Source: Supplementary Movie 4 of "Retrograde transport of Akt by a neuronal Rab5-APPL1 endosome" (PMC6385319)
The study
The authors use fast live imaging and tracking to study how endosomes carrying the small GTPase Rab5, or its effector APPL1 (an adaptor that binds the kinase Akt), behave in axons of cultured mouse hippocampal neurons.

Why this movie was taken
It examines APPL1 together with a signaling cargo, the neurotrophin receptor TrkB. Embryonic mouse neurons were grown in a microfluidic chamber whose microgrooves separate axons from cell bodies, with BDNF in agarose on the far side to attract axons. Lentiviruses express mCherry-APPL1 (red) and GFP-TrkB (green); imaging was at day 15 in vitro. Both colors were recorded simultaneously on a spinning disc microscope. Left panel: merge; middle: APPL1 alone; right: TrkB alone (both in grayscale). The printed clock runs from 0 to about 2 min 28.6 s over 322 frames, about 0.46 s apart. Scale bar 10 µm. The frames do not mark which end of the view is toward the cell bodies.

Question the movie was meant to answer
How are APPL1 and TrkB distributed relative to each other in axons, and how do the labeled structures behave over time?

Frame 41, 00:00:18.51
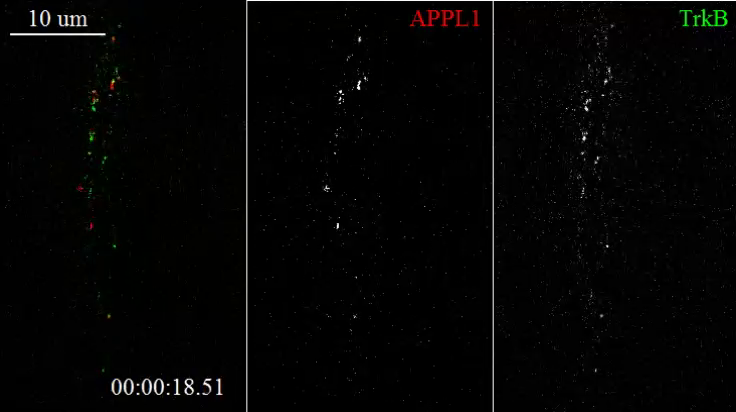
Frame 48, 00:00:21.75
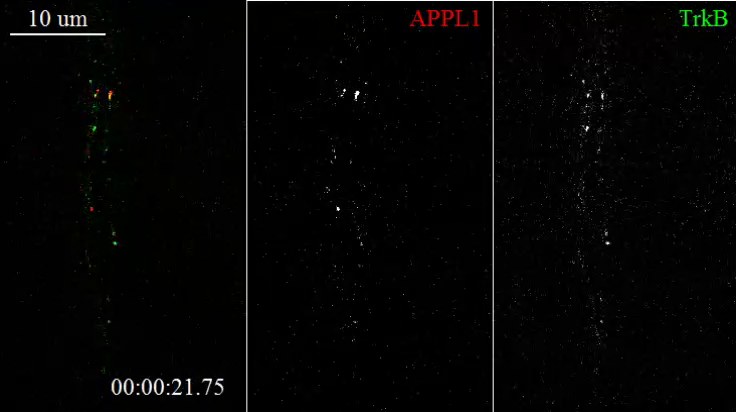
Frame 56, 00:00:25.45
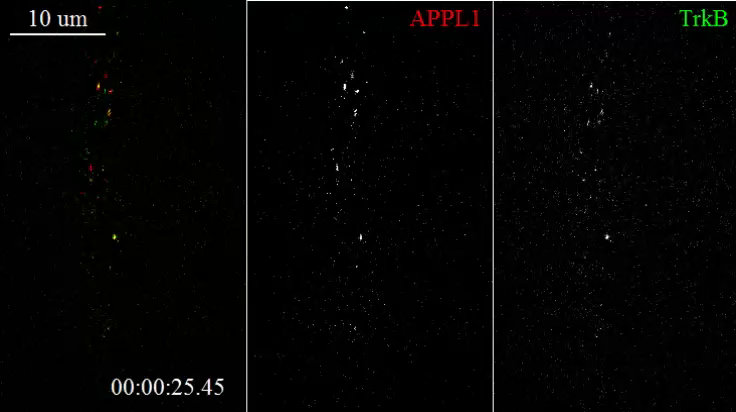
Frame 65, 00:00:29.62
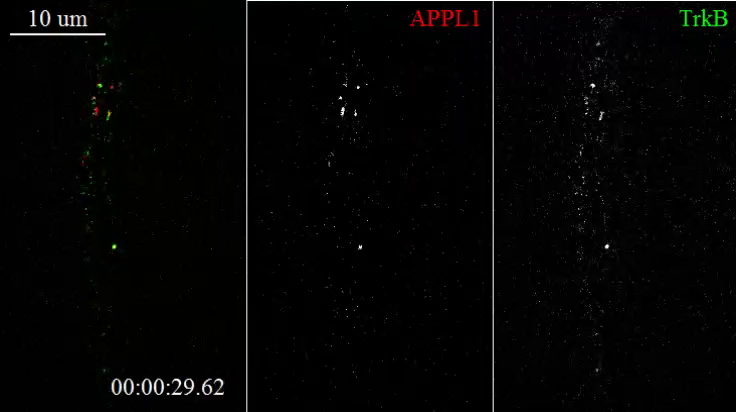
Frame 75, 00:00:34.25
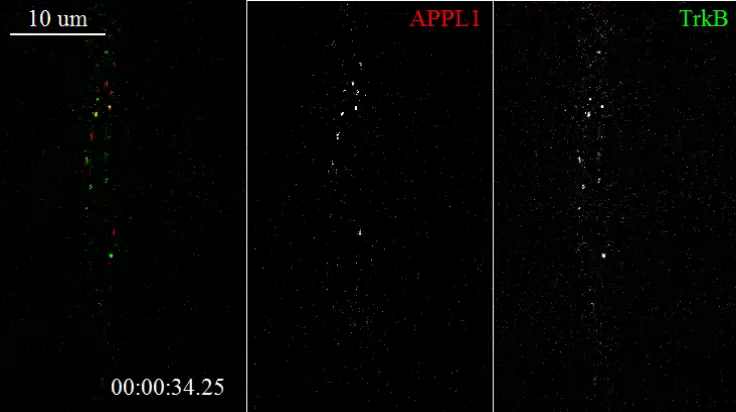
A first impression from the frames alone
One persistent TrkB compartment repeatedly loses and regains APPL1. Seen: TrkB stays at this compartment while APPL1 falls below detection by about 17.6 s. APPL1 is clear again once a dual-labelled spot merges (about 23 s), weakens at 31–34 s, returns at 35–38 s, and is clear again at about 48–55 s. In the first loss TrkB drops only about a fifth, so shared dimming does not explain it. Established: APPL1 is a cytosolic adaptor recruited by Rab5, so it can exchange on and off a membrane. Inference: one receptor compartment may pass through adaptor-bound and adaptor-free states several times within a minute, rather than maturing once from APPL1-positive to APPL1-negative. Some changes could instead be APPL1 endosomes docking and leaving.

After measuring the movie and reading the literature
Endosome's adaptor flicker may be exaggerated by filtering
A spot carrying the receptor TrkB in an axon appears to lose and regain the adaptor APPL1 three times in under a minute, but one of the three regains is clearly a merger with another labelled spot, the movie looks as if steady signal was filtered out (which can turn small changes into on/off flicker), and the paper already notes that APPL1 levels vary.

What cannot be tested comes first: the cause. The movie has no unfiltered version and no third marker, so I cannot tell whether APPL1 truly cycles on and off this membrane.

What is seen: one TrkB compartment loses and regains APPL1 three times in the displayed movie. APPL1 goes from about 1190 units (frames 15-35) to background (78, frames 39-44), high (1937, 52-66), partly down (490, 70-75), up (1105, 76-82), down (285, 89-101) and up again (1113, 102-119). At similar TrkB brightness APPL1 still differs about five- to seven-fold, and neither the whole field nor another spot on the axon dims with it. Against a clean result, TrkB falls about 27% in the first loss and halves in the last, its brightest pixels are clipped, and the two signals correlate overall.

The compartment is not isolated. The first regain is a merger with a partner carrying both labels; such visitors fill 67% of frames 43-51, matched by only 4% of windows. The other two regains are different: for the second, no frame of nine has a visitor in both colours; for the third, a faint neighbour seems to approach but is no commoner than chance. So delivery is shown for one regain of three. A possible departing piece after frame 67 is ambiguous.

The display is a second problem. The Methods describe a filter that removes slowly changing signal, and the authors supply one APPL1 movie before and after it. Movie 4 resembles the filtered version: typical brightness on the axon is 1 to 3, against 1 filtered and 211 raw. In ten tracks from that pair, every one shows a larger on/off swing after filtering (10- to 21-fold, against 0.9- to 3.8-fold raw), and five with nearly steady raw signal flicker strongly. But in eight of ten the filtered trace follows the raw one, so the filter mainly magnifies real changes. Motion of the compartment does not predict APPL1 well either. That movie 4 was filtered is inference.

My reading, about 60%: modest real APPL1 changes, at least one by merging, exaggerated into on/off. Direct recruitment remains possible, chiefly for the second regain.

The paper already reports this variation: APPL1 on TrkB endosomes 'was not constant', marked in Fig. 4A; Supp. Fig. 2 gives only event counts. Outside axons, contacts that change APPL1 content are known (PMC10397212). What is left is a one-compartment time course and a caution about judging APPL1 on/off from such movies.

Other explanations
1. True APPL1 exchange on and off one membrane, without large display exaggeration (first reader's inference), about 20%. For: regain 2 has no visitor (0 of 9 frames); no departing spot found in loss 1; TrkB-matched frames differ. Against: regain 1 is a merger; the filter control makes 10- to 20-fold on/off from 0.9- to 3.8-fold raw change.
2. All changes are docking and leaving of APPL1 endosomes, about 10%. For: regain 1; a possible departure at 67-70. Against: only 1 of 3 regains beats chance; regain 2 shows none. Carriers below detection cannot be excluded, and fusion cannot be told from docking.
3. Focus or brightness alone, about 10%. For: TrkB also falls in losses 1 and 3, the spot narrows, and APPL1-TrkB r=0.52. Against: TrkB-matched APPL1 differs about 5-7 fold; other APPL1 spots do not dim.
4. Noise alone: rejected, autocorrelation 0.73 at lag 1 and 0.34 at lag 5.

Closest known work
Nearest: PMC6385319 (source, opened): APPL1 varies on TrkB-positive endosomes in this very experiment. Left as new: only the one-compartment time course, the merger at regain 1 and the filter caution.
PMC10397212 (opened in passages): APPL1/EEA1 endosomes; collisions, kiss-and-run and fusions trigger APPL1 loss; cites Zoncu 2009 for reversal on PI(3)P depletion. Same: contacts change APPL1. Differs: not axons, no TrkB, conversion called irreversible.
PMC9359993 (opened in passages): kiss-and-run of Rab5 vesicles with sorting endosomes passes cargo; different markers.
PMC2930004 (opened in passages): APPL proteins associate dynamically with endosomal membranes; no single-endosome time course in those passages.
PMC5732320 (opened in passages): APPL1 on a subset of receptor-carrying very early endosomes; no on/off cycle in those passages.

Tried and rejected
My earlier claim that two of three regains are deliveries: the visitor test supports only regain 1; regain 3 is at chance and regain 2 has none. Filtering as sole cause: filtered tracks follow raw in 8 of 10. Whole-field dimming and noise as sole causes. Compartment speed v APPL1: weak (rho 0.18, p=0.06; APPL1/TrkB ratio rho 0.09). Reference spot on the same axon: tracker lost it after about frame 50, so later values are unusable. Departing spot in the first loss: only a small APPL1 peak at y 243, frame 36. Movies 2, 3 and 5: no TrkB; static APPL1 spots stay visible in 3 and 5.

